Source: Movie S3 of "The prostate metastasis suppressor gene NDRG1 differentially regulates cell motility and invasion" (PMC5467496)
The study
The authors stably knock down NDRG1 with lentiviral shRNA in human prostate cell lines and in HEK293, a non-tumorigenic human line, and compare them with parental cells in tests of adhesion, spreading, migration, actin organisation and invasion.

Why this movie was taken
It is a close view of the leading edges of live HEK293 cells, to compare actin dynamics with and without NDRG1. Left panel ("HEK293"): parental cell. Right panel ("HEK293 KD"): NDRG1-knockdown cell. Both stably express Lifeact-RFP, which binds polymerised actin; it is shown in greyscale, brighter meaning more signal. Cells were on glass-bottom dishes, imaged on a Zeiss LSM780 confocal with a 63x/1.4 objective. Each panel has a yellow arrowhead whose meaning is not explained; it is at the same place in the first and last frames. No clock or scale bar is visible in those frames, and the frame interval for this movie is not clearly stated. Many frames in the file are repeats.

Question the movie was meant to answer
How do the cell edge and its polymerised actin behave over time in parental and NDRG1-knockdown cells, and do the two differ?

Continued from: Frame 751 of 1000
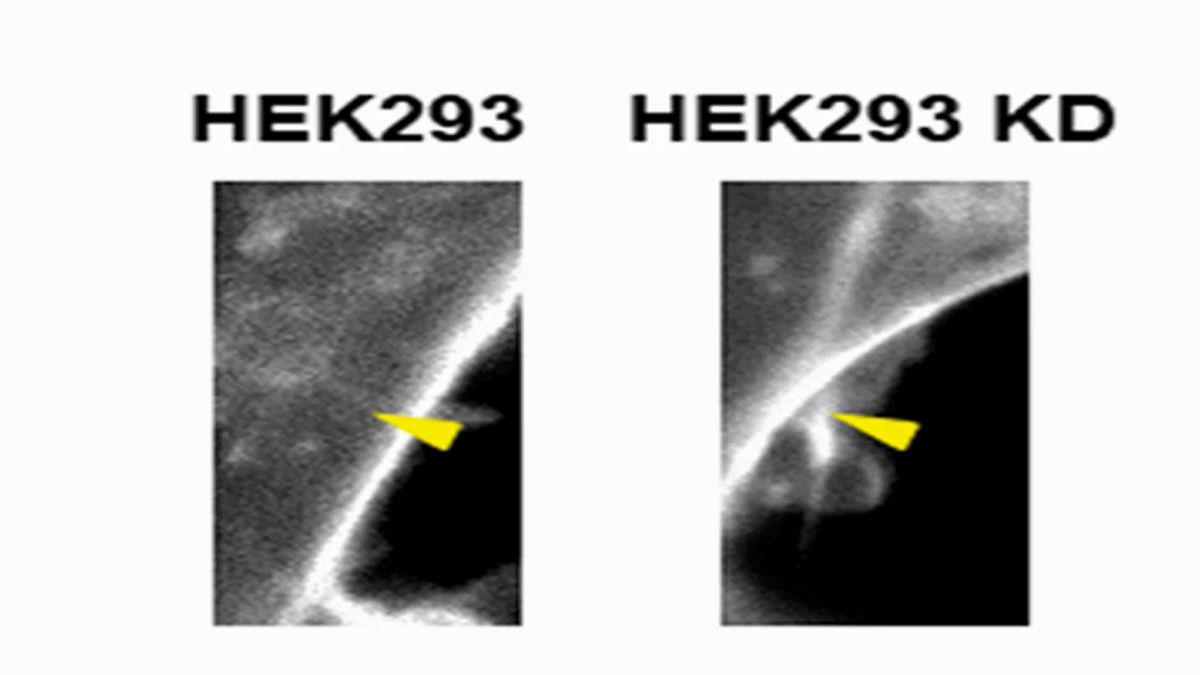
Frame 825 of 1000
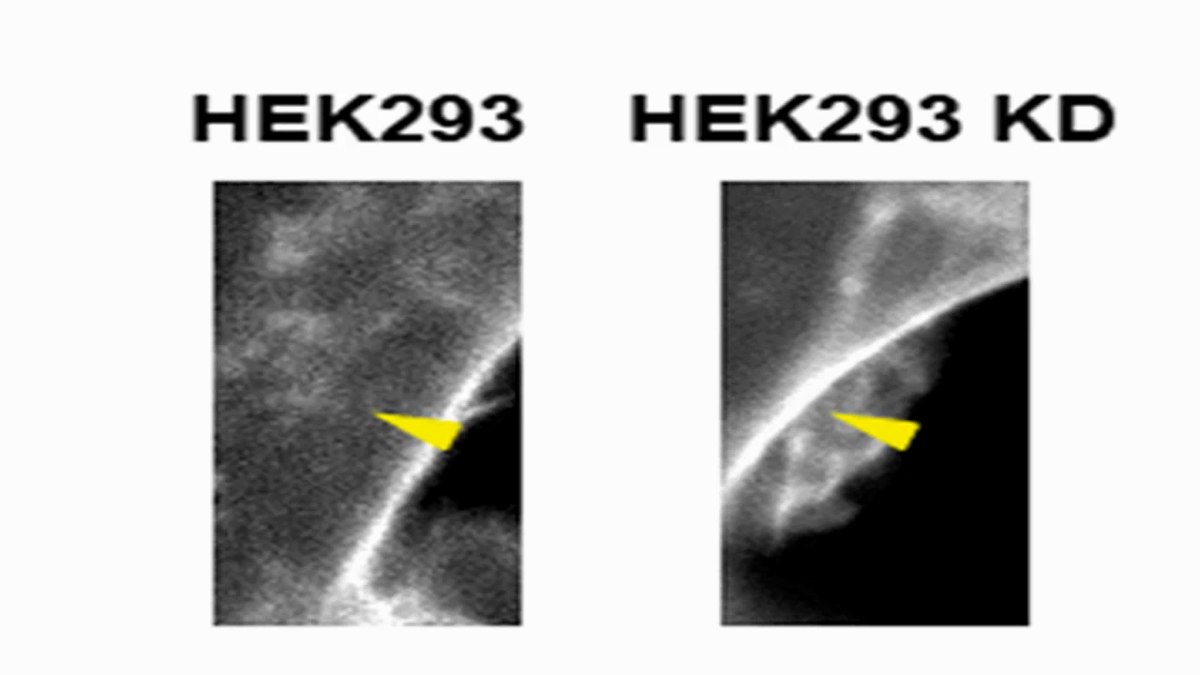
Both cells start a new round of protrusion. In the parental cell, the lobe at the dense node loses its actin-rich rim as a dim, rounded lobe swells from the same place and keeps enlarging, while the node spreads into a diffuse patch. Expansion where dense actin has thinned fits renewed blebbing through a weakened cortex, but a low lamellipodium would also look dim. The thin process beside the arrowhead sharpens, swings away and appears forked by the end, more like one or two actin-rich spikes than a veil. The cable slims and moves outward by about its own width, gaining on the tip of that process, which slides along the edge but hardly moves outward. This argues for cell advance over uniform drift, unless the process happens to retract at the same rate.

In the knockdown cell, the central rib fades as its loops tighten into a ring, then open into an angular sheet. This sheet and the neighbouring veil widen into a nearly continuous ruffled apron with folded internal strands, probably branched actin assembly with buckling. A short stretch of the deep bundle brightens a little and carries puncta, but most of it stays dimmer than before, so filament loss, reorganisation or a lasting focus change all remain possible.

The knockdown protrusion is now broader and more folded, while the parental edge is the one whose cable advances.

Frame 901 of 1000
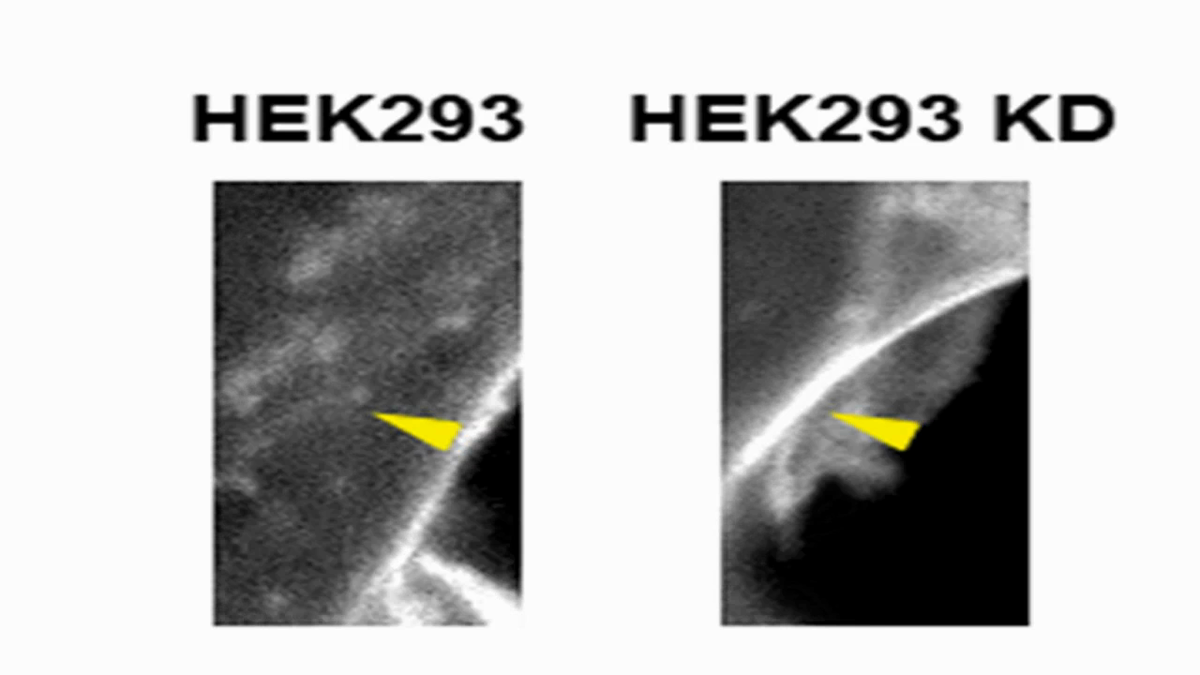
The parental cell completes another sparse-then-dense cycle at the dense node. Its dim lobe first gains a smooth, faint border, which quickly becomes a bright rim joined to the cable, then thickens and straightens as the lobe flattens. This repeat at the same site strengthens the bleb reading (cortex reassembling, then probably contracting), though a ruffle folding back or contact with a neighbouring cell remains possible. A new dim veil appears in the angle between rim and cable. The forked spike shortens into a low ruffle beside the arrowhead as the cable moves outward by more than its own width. Diffuse internal actin resolves into oblique streaks, perhaps bundles forming or entering focus.

The knockdown cell splits its apron into two behaviours around a marginal cable that does not move. Near the arrowhead, loops collapse around a brightened rib into a compact, notched fold, consistent with retraction and buckling. The neighbouring veil loses its internal strands and spreads along the margin as a smoother, dimmer sheet, probably a flatter lamellipodium. The deep bundle's brighter stretch blurs again.

Both cells thus retract and extend protrusions side by side; the clearer contrast is that only the parental cable advances, which one cell each cannot tie to NDRG1.

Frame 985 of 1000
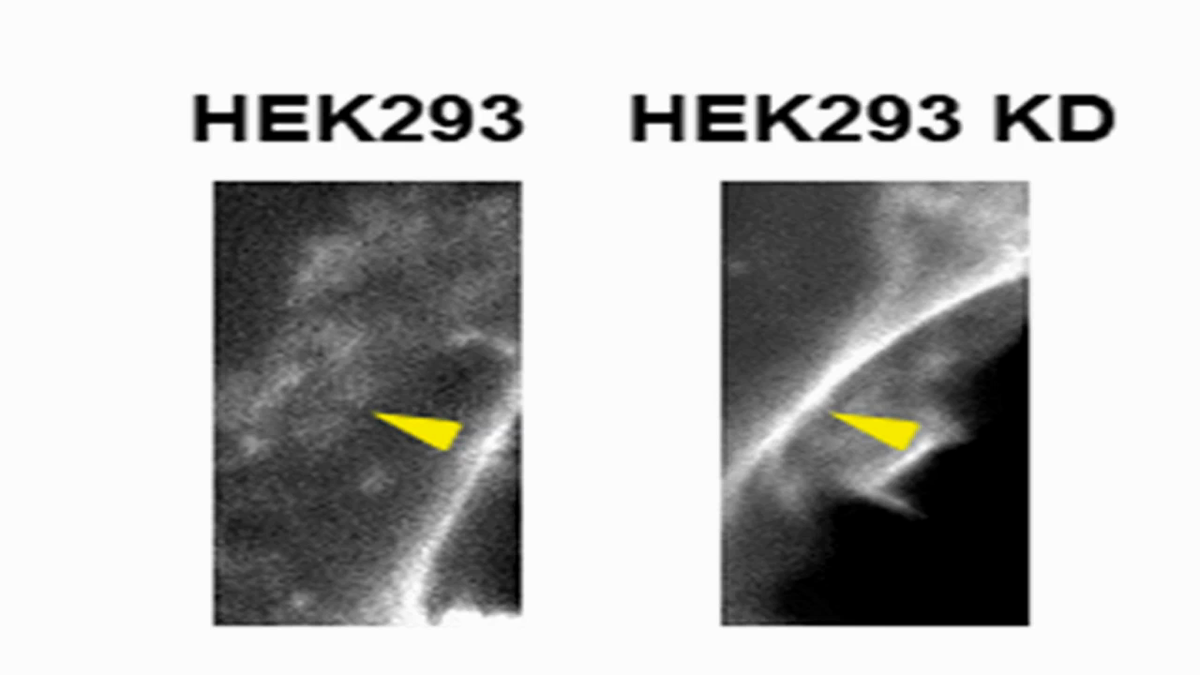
Both cells end the movie still remodelling protrusions outside a persistent actin cable. In the parental cell, the bright lobe rim becomes short and ragged. Contraction or folding may contribute, but the node also travels with the advancing cable and carries the rim out of the field. The dim veil in its angle spreads beside the cable and fills the remaining space with little dense actin. The cable bends slightly, broadens and again shifts outward. Just inside it, a hooked actin strand borders a darker patch, perhaps a vesicle or a gap between bundles.

In the knockdown cell, the compact fold reopens into a tapered spike and a rounded loop. The spike then shortens and blurs as the loop becomes an angular sheet edged by sharp, bright ribs, suggesting filament bundling or folding. The neighbouring veil keeps spreading with a jagged front, then draws back and gains internal actin at the end. Even so, the apron as a whole covers more ground than earlier, so this protrusion has persisted by remodelling rather than collapsing.

Across the movie, knockdown protrusions more often look ribbed and folded and finally build a lasting apron, while the parental cell first retreats and then advances its cable. With one cell each, neither difference can be assigned to NDRG1.

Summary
Each cell holds its edge with a contractile-looking actin bundle and builds actin-based protrusions outside it. Lifeact shows where filaments gather, not their turnover or the force on them. The file holds 40 distinct images, each repeated about 25 times; times are frame numbers because the real interval is unknown.

The parental cell starts with a doubled marginal cable and a small knot (frame 1). Its cable draws inward by about half its width (to about 125), halts, then from about 350 advances steadily to the end by about seven times its later width. Meanwhile it inflates a dim lobe, rims it with actin and folds it into a dense mass (about 251–351), then clears that mass to leave a smooth cable (525–601). A lobe further along the margin gains, loses and regains a bright rim (601–901).

The knockdown cell keeps its bowed margin nearly in place while its deep bundle slides sideways and later dims. A spike and veil become a fan (251), collapse (351), and return as ribs with a sheet between them (601). From then on the protrusion never fully withdraws: it passes through looped and pointed sheets (675–751) to a broad ruffled apron (825) that is still larger at the end (985).

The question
The movie answers this partly. It clearly shows that both edges are dynamic: each repeatedly extends sparse sheets or lobes, enriches them with actin and draws at least part of them back beside a persistent bundle.

The two cells do differ. The parental cable retreats and then advances, whereas the knockdown cable moves only about a tenth as far, if both panels share a scale. The parental cell's early protrusions fold away completely by 601; the knockdown cell's do so at 351, but later persist as an expanding, ribbed and folded apron. Protrusion density is not a constant difference, since the parental cell has the denser one at 351. In the companion whole-cell Movie S2, the parental cell likewise reshapes into a curved cell with one broad front while the knockdown cell stays compact, ruffling around most of its outline. That agrees with the contrast here but adds only one further view of each line, and the cells may not be independent. Neither movie can attribute the differences to NDRG1.

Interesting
1. The knockdown cell's deep bundle slides sideways by about three of its widths over the movie, then loses much of its brightness from about 725 to the end, while the margin hardly moves. The whole cell interior may be shifting behind a fixed edge, or the bundle may be dismantled or join the marginal cable, which becomes smooth and bright at the same time (751). The slide is clear; transfer is a guess, and a focus change could cause the dimming. Photoactivated actin and z-stacks could test it.

2. The parental cable advances smoothly rather than in steps tied to each protrusion's collapse, and it thins and dims meanwhile. This gives no support to the cable moving by taking in retracted actin. Internal actin moves the same way, so the cell body and edge probably travel together. Whole-field drift is less likely, because the direction reverses early and because a thin process tip stays almost in place as the cable nears it (750–825), but it is not excluded. Tracking the cable against substrate beads and labelled paxillin adhesions would separate these.

3. The parental lobes begin dim and gain dense actin later, repeatedly at one node (525–601, 825–901), whereas several knockdown sheets spread beside ribs already present (450–601). In bleb models and the observations behind them, membrane expands in 10–30 s, then a new cortex pulls it back over 1–2 min (PMC4632591); without a known interval that timing cannot be checked. Ribs first would suit filopodium-like bundles: in colorectal cancer cells, NDRG1 loss raises CDC42 activity and filopodia (PMC8120473). The order is moderately secure for these events but not universal, since some knockdown veils appear first (400–475); the mechanism is not shown. A membrane marker with labelled myosin II, plus blebbistatin, CK-666 or CDC42 inhibition in many cells, would help distinguish them.

